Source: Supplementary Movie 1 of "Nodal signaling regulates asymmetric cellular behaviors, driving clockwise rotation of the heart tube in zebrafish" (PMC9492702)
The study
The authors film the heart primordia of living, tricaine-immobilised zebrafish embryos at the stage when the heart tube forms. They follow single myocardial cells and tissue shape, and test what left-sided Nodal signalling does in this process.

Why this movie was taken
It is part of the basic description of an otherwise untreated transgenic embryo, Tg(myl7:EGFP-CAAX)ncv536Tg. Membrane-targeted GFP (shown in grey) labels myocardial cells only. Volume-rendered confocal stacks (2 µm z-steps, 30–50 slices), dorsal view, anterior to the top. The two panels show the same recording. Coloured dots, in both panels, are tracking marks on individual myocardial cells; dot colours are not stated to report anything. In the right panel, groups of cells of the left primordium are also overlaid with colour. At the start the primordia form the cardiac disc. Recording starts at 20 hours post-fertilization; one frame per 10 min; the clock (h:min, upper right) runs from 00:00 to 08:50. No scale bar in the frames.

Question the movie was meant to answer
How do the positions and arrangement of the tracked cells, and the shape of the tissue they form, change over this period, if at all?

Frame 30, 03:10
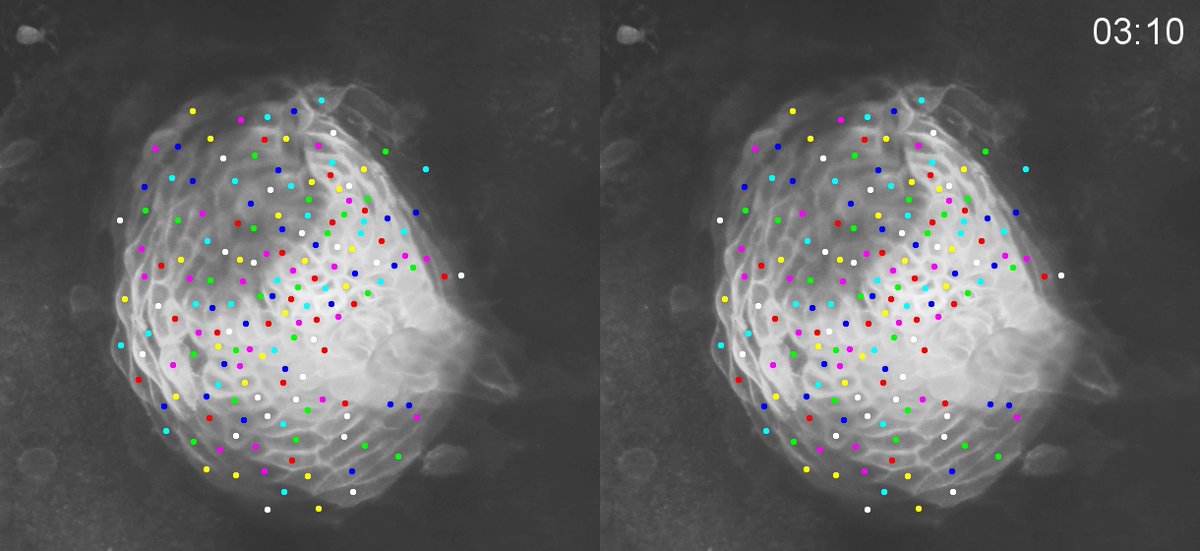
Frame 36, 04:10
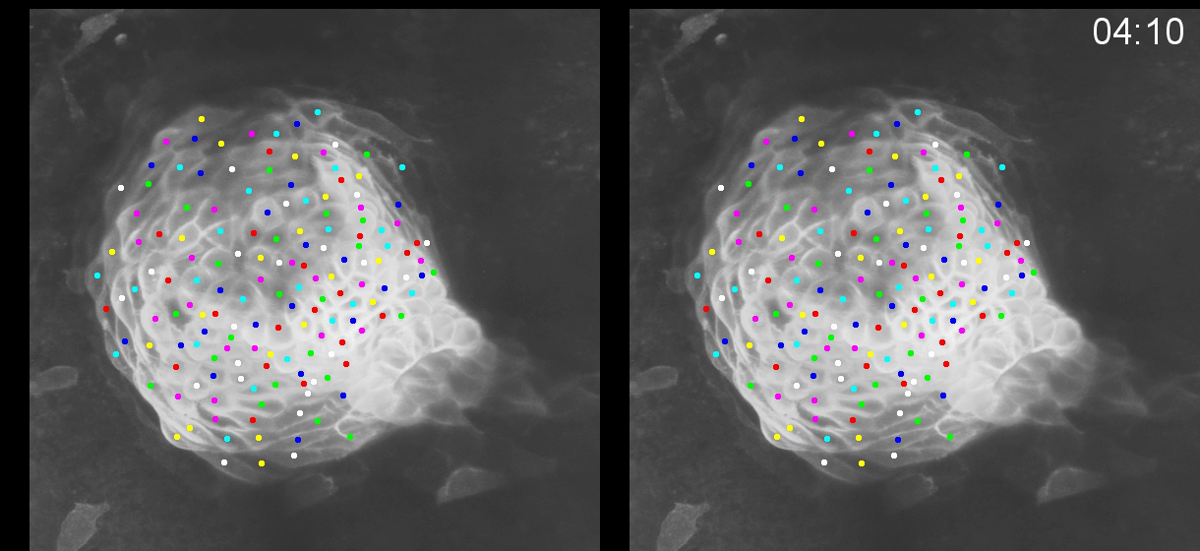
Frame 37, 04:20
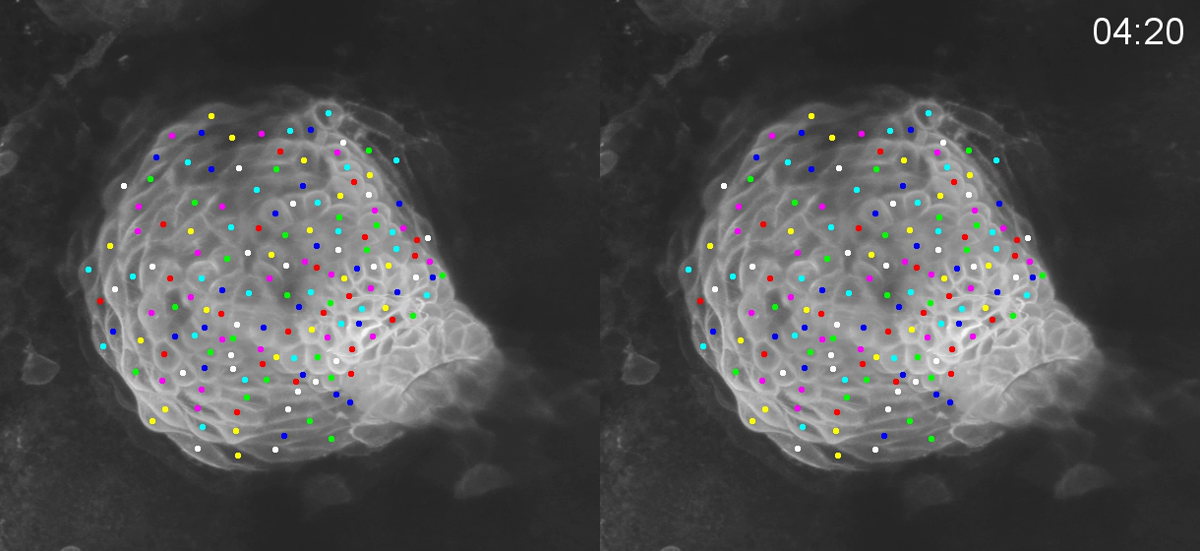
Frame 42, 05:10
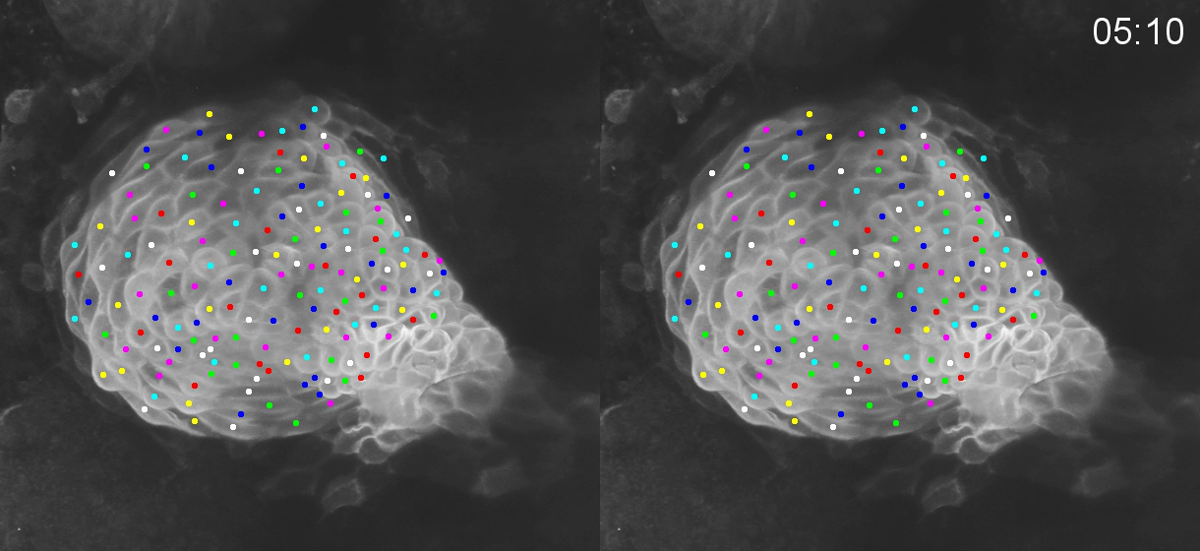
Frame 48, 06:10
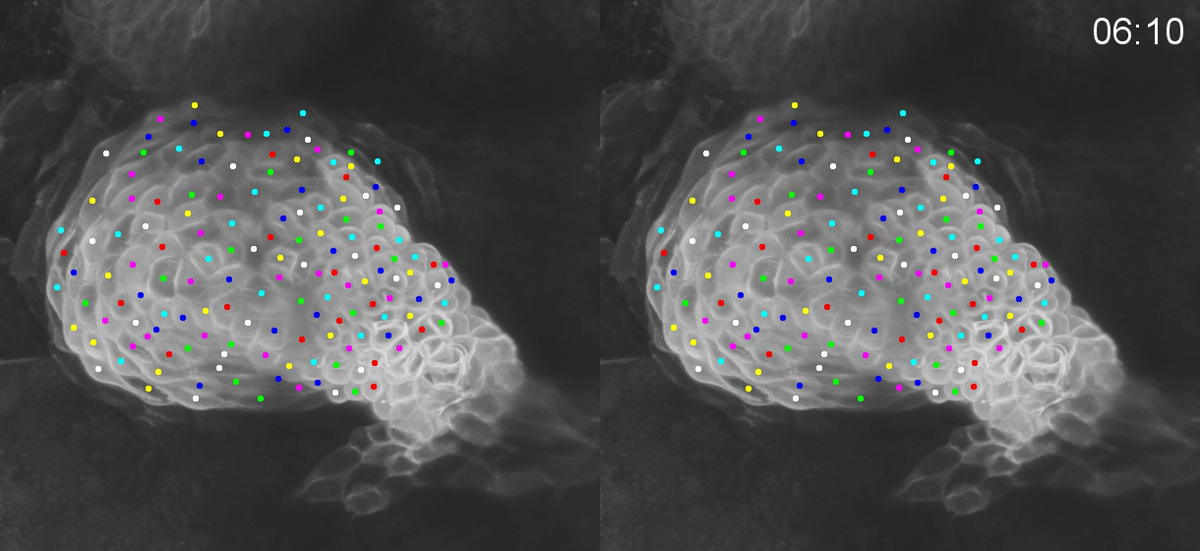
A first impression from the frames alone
A persistently dark spot stays with the same tracked left cell and is later the large rounded outline in the cone. Seen: a dark, membrane-poor spot appears just inside the left margin around 02:30. The same mark sits beside or inside it through 03:30, 04:10, 04:40, 05:40 and 06:10. From 06:30 the large rounded outlines with dark interiors appear around this mark and its neighbours. The notes treated the sharp outlines as an imaging change. Sharpening may be imaging, but the spot predates it by about four hours and moves with the tissue. Inference: it could be an unusually large or flattened cell, a thin place in the wall, a cell with weak reporter, or a local hole or pit. A very early enlarged atrial-type cell would be of interest, because chamber-specific cell shapes are usually described later.

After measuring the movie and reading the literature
One heart cell stays dim for hours
In one zebrafish embryo, one tracked cell of the forming heart is the darkest or second-darkest inside in 40 of 54 time points, but its outline is only moderately large and the cause, probably reporter level or viewing geometry, could not be tested.

The tests that would decide the cause, single optical slices, cell height and a second marker, cannot be run on these rendered images. What follows is one cell in one embryo.

The first reader noticed a dark spot in the left heart sheet that stayed with one tracked cell and later became a rounded outline with a dark interior. That holds. The green mark is present in 54 of 54 time points. Compared with all inner tracked cells in the same way, its interior is darkest or second darkest in 40 of 54 frames, including 25 of 26 from frame 19 to 44 and 10 of 10 from 50 to 59. Over frames 19-59 it is the darkest of 118 cells. A separate search for the dark blob finds this mark nearest in 42 of 48 frames. It begins at about 01:20, earlier than the reader saw, though at first as a patch wider than one cell.

The persistence has gaps. In frames 13-15 and 17 the cell is only rank 7-9. Contrast almost disappears at frames 45-47, is then shared with a magenta-marked neighbour, and at the end the dark stripe slides off the mark. One edge cell is darker if shorter tracks are counted.

Its outline, about 160-213 square micrometres at four readable frames, ranks 1-5 of 25-27 local cells and is like its neighbours. A special early atrial-type cell therefore has no positive evidence, and published work states that apical areas are uniform at 24 hpf. A hole is unlikely, because the spot is brighter than background and finally has a closed outline, but a shallow pit is not excluded.

Two ordinary causes remain, both inferred. Little membrane may face the viewer in a gamma-altered rendering; undimmed borders in 10 of 10 frames and the lost contrast favour this. Or the cell may carry little or late reporter; hours of persistence favour this, and the paper notes later GFP in peripheral cells.

In Movies 3, 6 and 7, milder persistent dim cells occur in 3 of 3 and an equally extreme one in 0 of 3. This looks like the tail of an ordinary spread. The paper displays the cell in Fig. 2 without remark, and Supplementary Fig. 1 and Fig. 4 measure only lengths. Interest is low.

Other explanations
1. Unusually large or flattened early atrial-type cell, about 12%. For: area rank 1-5 of 25-27 at four frames, broad left end. Against: neighbours are similarly sized, Voronoi area only about 1.2-1.3 times the local median; height and chamber identity untested. 
2. Hole or pit without a cell, about 6%. For: darkness. Against: the authors track a cell there in 54 of 54 frames; a closed outline surrounds the dot from about frame 42; brightness is above background (126 against 55 at frame 30; 111 against 38 at frame 50) and above the central opening in 4 of the 4 frames 17-21 compared (e.g. 81 against 65 at frame 19). Tissue below a hole could also add light, so a shallow pit is not excluded. 
3. Fixed image defect, dot or masking artefact, or a tracking swap, about 2%. Against: it moves with tissue; dots were masked for every cell alike; the dot's neighbours keep their arrangement.

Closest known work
Nearest opened: PMC9492702 (source): same embryo; reports later myl7:GFP in peripheral than inner cells, and rounding; left over is only that brightness differences can stay with one cell for hours. PMC13106787 (passages opened): states that apical area and circularity are uniform at the 24 hpf heart tube and diverge in ventricular curvatures by 48 hpf; related question, different sample; speaks against a distinct large cell class at this stage. PMC8354640 (passages opened): tracks cardiomyocytes from 28 hpf and their later shape change; no dim cell seen in the passages. PMC11408654 and PMC10560569: abstracts in search only, atrial wall cells and cone-to-tube assembly.

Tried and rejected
First dot linking broke at frame 28/29 and was replaced by local flow correction. Watershed areas before frame 42 leaked into neighbours and are discarded. The first cross-movie script returned nothing and was rewritten. Persistence is not special to this cell: early-late r is 0.48 without it. Height, thickness and slices could not be measured.

